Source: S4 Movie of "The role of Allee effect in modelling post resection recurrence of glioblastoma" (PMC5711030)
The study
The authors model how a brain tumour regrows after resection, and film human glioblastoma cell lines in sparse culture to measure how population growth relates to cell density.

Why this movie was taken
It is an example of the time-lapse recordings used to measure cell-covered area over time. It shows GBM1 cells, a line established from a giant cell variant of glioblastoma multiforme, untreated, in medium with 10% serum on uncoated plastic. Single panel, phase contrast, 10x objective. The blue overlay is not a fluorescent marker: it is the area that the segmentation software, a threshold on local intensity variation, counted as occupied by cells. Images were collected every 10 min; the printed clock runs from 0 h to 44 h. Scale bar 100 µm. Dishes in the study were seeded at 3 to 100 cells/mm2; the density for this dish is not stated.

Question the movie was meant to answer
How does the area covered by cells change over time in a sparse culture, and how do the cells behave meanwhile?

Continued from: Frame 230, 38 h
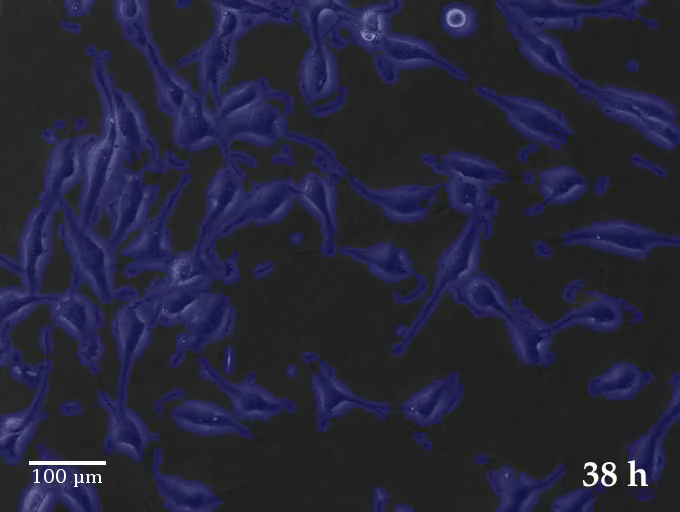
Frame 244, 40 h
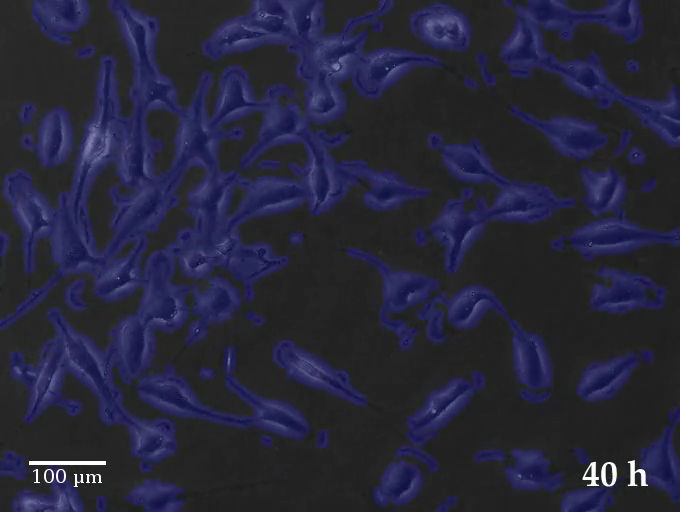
The population has added cells in another burst of division, with three cells cleaving within about half an hour of each other. The smooth sphere near the top stayed round for about an hour, then became two-lobed and began to flatten, confirming mitosis; its daughters still lie pressed together within one oval outline. In the left network, a bright, partly rounded cell became a compact sphere, cleaved and is now a flattened pair with a bright cleft between them. A third sphere became two-lobed at the lower-left edge, but the frame cuts off its daughters. The coincidence could reflect residual synchrony or simply more cells available to divide.

Around them, contacts keep failing. The lower-centre sisters' thin process released after about an hour, leaving two separate spindles. In the right-hand group, one cell withdrew its long tail within roughly half an hour and became compact, while the chain below lost its end cell.

I count about 60 cells; covered area has risen a little further, to about 41% of the field, though much of the centre remains open.

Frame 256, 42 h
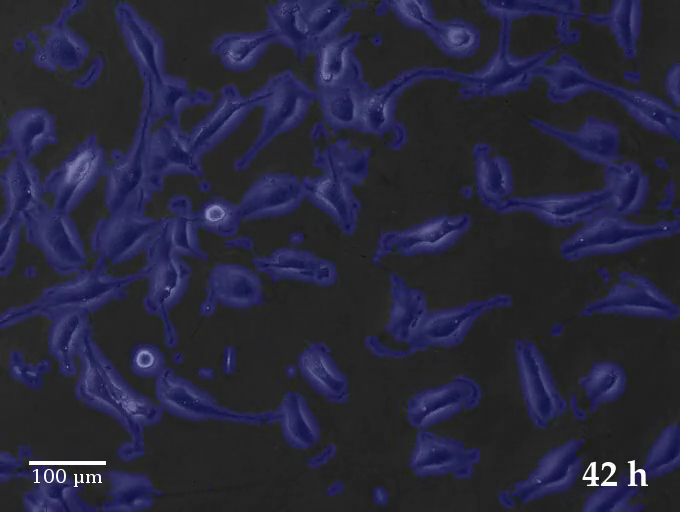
The population is still proliferating, with one division completed and two more cells apparently entering mitosis, all in the denser left half. A compact cell at lower left became a sphere within about 40 minutes, stayed round for roughly another 40, then became two-lobed and flattened against its elongated neighbour. This fits mitosis, although overlap makes the daughters hard to separate. Just above it, another cell drew in gradually for over an hour before becoming a smooth sphere. A left-network cell rounded faster, within about 40 minutes, and still holds a thin, probably retraction-fibre, attachment. Neither has cleaved.

The top-centre daughters have emerged from their shared outline: one stretched away while the other remains compact and bright, with a process still joining them.

A teardrop cell in the upper cluster now reaches the right-hand network through a process well over 100 µm long, while the tether right of centre released within about 40 minutes. I count about 60 cells, without a clear gain in area, as fresh rounding offsets spreading.

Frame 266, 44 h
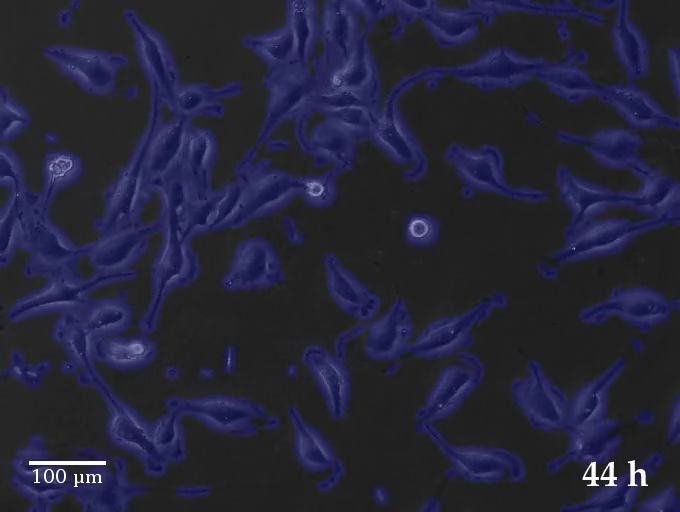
The population is still proliferating at the end of the recording. The left-network sphere elongated and cleaved within about 20 minutes and is now two flattened cells with a cleft between them, confirming mitosis. An upper-cluster cell rounded, became two-lobed and left two stacked cells, another division. At far left, a bright spindle became a sphere, then two-lobed, but is now lumpy on a thin stalk, so cytokinesis with blebbing is likely and damage possible. The lower-left sphere became irregular and is respreading within one outline, so its division is unresolved. A spread cell off the tip of the left network rounded and, after about 40 minutes, briefly looked two-lobed, probably cleaving with overlapping daughters. An isolated spindle rounded within about 20–40 minutes and probably marks mitotic entry.

The teardrop cell's long process lost contact with the right-hand network, then rejoined it within about an hour, again fitting reversible adhesion.

I count about 65 cells, roughly double the starting number, although border traffic contributes. Covered area has risen more, from about 15% to 40% of the field, so each cell now covers more substrate on average. It has been flat since about 40 h, with substantial substrate still free: crawling redistributes cells without filling gaps evenly.

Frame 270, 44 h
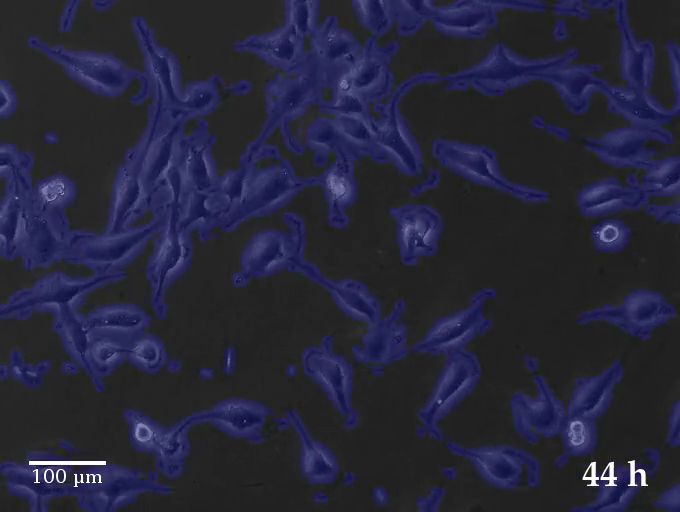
The population is still dividing as the recording closes. The isolated sphere became two-lobed within about 10 minutes and is now a spreading pair with a bright cleft between the daughters, confirming mitosis. The unresolved lower-left cell drew out into two rounded bodies joined by a thin strand, probably an intercellular bridge, so its single outline contained two daughters.

In the lower-right cluster, a spread cell rounded within about 10 minutes, stayed spherical for roughly 20 more, then became two-lobed. Two further cells, in the right-hand group and at lower left, have rounded without cleaving. The bright body at the tip of the left network, briefly two-lobed at 44 h, has elongated and dulled; this fits overlapping daughters starting to spread, but I cannot separate them. The far-left body stays lumpy, making damage or dying more plausible.

Near the centre, a compact cell and a spindle met through processes within the last 10 minutes. I count 65–70 cells; coverage barely changes, at about 40% of the field.

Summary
GBM1 cells combine two processes: protrusion and rear retraction move them across the plastic, while mitosis adds cells. At 0 h about 30 cells occupied the field, including three bright pairs that soon flattened like new daughters. By 5 h I counted about 40, some probably immigrants. From 5 to 19 h the count barely changed: few cells divided (clearly at about 9 and 12 h, probably once more near 10 h), while many stretched, shortened, met and separated.

Divisions became frequent from about 20 h and continued in bursts to 44 h. In the clearest cases a spread cell rounded within about 10–40 minutes, cleaved within roughly another hour, and its daughters flattened and often crawled apart, some still joined by a thin strand. Contacts formed and broke over hours, so chains and networks kept rearranging, mostly in the left and upper field. At 44 h I counted 65–70 cells, some still dividing.

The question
Covered area, read from the mask, rose about 2.7-fold, from 15% to 40% of the field, but in stages. It climbed quickly to 21% by 5 h, crept to 24% by 19 h, then grew steadily to 41% by 40 h (doubling in about 30 h) and stayed flat to the end. Cell number a little more than doubled, so area and number do not run in step. Early on, area rose faster, as rounded or overlapping cells spread and parted; after 40 h it stalled while cells were still added, as fresh rounding and compact daughters offset spreading. Meanwhile cells migrate, swap neighbours and divide, whether isolated (26–28 h and 44 h) or clustered.

Cell counts are by eye, cells cross the borders, the mask includes margins and fragments, and the 28 h strip is an artefact. One dish does not test density dependence.

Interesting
1. Divisions cluster in time. No tightly rounded cell appeared between about 12.5 and 18.5 h; at the later division rate roughly five divisions would be expected in that time. Partial synchrony or slow recovery after handling could explain the lull better than chance at a constant rate; confidence is moderate, from one field. Tracking lineages with a FUCCI cell-cycle reporter, and comparing with randomised division times, would separate these.

2. Cells gather without staying attached. Networks persist in the left and upper field while individual contacts, including those between sisters, break. Turnover is clear; its cause is not. Local division, chance encounters, attraction or uneven substrate could produce it. Simulated non-attracting movers, cadherin blockade and a uniformly coated substrate would test these.

3. Some cells round abnormally. Clear mitoses stay spherical for about an hour or less, but one cell near the top stayed bright from about 3 h, mostly as a sphere from 5 to 9 h, before probably dividing. Another, at lower left, crawled half-rounded from about 6 to 13 h and then spread as one cell. A third rounded at 9 h as a strand to its neighbour parted and respread within half an hour. One daughter at 34 h collapsed and shrank. Poor adhesion is plausible, since partial detachment alone can drive rounding in other cells (PMC10165398); delayed or faulty mitosis would be relevant to a giant cell variant. Confidence is high for the durations and low for the cause. Histone and membrane reporters would show chromosome segregation and cleavage.

